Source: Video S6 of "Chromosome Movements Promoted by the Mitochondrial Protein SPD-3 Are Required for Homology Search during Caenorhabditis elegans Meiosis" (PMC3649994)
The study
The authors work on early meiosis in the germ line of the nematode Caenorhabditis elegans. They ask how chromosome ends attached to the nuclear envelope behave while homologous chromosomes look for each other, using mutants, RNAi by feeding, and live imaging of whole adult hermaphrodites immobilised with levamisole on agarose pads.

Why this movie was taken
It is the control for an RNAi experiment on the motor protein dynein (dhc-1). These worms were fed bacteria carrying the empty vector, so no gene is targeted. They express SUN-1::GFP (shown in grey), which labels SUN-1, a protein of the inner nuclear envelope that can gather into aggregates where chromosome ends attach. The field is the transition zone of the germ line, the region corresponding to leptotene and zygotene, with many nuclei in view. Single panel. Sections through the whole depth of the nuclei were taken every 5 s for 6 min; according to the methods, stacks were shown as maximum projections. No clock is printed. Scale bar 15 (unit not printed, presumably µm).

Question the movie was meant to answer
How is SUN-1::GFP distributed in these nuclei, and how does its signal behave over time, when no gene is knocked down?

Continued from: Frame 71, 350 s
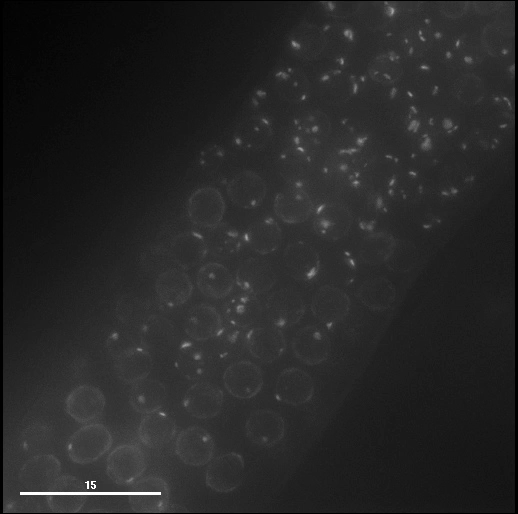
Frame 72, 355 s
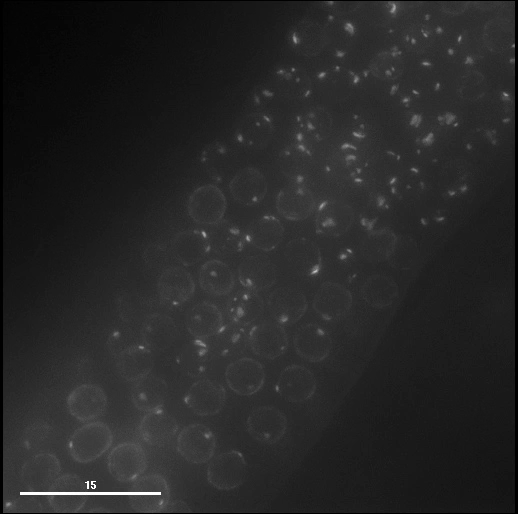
Chromosome ends are still being rearranged at 355 s, so mobility persists. The nuclei drift only about 0.4 µm.

Among the aggregate-rich nuclei, a beaded SUN-1 row, with a patch at one end and a round patch below, gives way within 5 s to three short curved bars, one beyond the other. Dynein probably slid the units along the membrane, while the round patch may also have turned from face-on to edge-on. In a nucleus lying among the continuous-rim ones, the opposite happens: a bar appears to move about 1.4 µm toward another aggregate, and the two end as a close stack, though identity across one step is uncertain.

Several large patches change little beyond their outlines, and most continuous-rim foci ride with their nuclei. In this untargeted control, gathering, parting and stable grouping therefore still coexist.

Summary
Germline nuclei in early meiosis gather SUN-1 where chromosome ends attach to the envelope. From other work, SUN-1 and ZYG-12 link these ends to cytoplasmic dynein, helping homologues meet. From 0 to 355 s the gonad shows a gradient: at one end nuclei have continuous SUN-1 rims, mostly with one or a few foci; toward the other, SUN-1 is mostly in foci, patches and curved plaques. No nucleus was seen passing from one state to the other, and the movie does not show which comes first.

Aggregates move micrometres within seconds and repeatedly meet and part. A plaque about 3 µm long formed by 35 s and broke up by 45 s; a row packed by 200 s and reopened after 210 s. One large patch stayed essentially one group from about 35 s to the end. Most rim foci stayed put, though some shifted 1–1.8 µm, and in two continuous-rim nuclei the envelope was drawn to a point at a focus, once as a 0.9 µm spike (250 s) that recoiled. Dynein pulling against chromosome and envelope elasticity is the probable cause, but was not tested here. Tissue displacement at 80–95 s limits interpretation there.

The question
The movie answers clearly in qualitative terms and partly in quantitative ones. Without knockdown, SUN-1::GFP forms continuous rims with few foci in some nuclei, and multiple aggregates over faint or invisible rims in others (0, 125, 220 and 355 s). In aggregate-rich nuclei the signal is highly mobile: aggregates slide, gather, separate and change apparent shape throughout, best seen at 25–45, 65–80, 160–190 and 200–220 s. After drift correction a typical 5 s displacement is 0.35 µm there early in the movie, easing to 0.25 µm, against 0.2 to 0.1 µm at the continuous-rim end. These are minimum estimates, because projection, nuclear rotation and 5 s sampling hide motion and prevent counts or proof of fusion. In the study's companion dhc-1 RNAi movie the same measure gives only about 0.1 µm over the whole field, which supports a role for dynein, though the two fields are not matched.

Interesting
1. Continuous-rim nuclei with one steady focus may not be early. In other work SUN-1 is even before meiosis, and in early pachytene one last aggregate remains at the X pairing centre (PMC3591285). They could thus be entering the transition zone or leaving it; some also lie among aggregate-rich nuclei. Confidence in lower mobility is good, in stage low. Test: co-image HIM-8, a ZIM protein, a synaptonemal complex protein and a centrosome marker.

2. SUN-1 foci sit at the points of deformed envelopes (100–120, 210–250 and 250–265 s). This suggests outward pulling even on slow-moving foci, and fits membrane bulging reported before (PMC2991264). The deformation is clear, its motor unproven; tissue contraction may have helped in the first case. Test: look for spikes after dhc-1 RNAi and with labelled microtubules.

3. Group lifetimes vary: many last seconds to tens of seconds, while one patch lasted over five minutes, moving as it went. Earlier tracking similarly found 71% of associations under 1 min and 7% over 3 min (PMC2991264). Durable groups might contain paired homologues or more chromosome ends. The variation is fairly certain, its meaning speculative. Test: track labelled pairing centres in three dimensions, with and without synapsis.

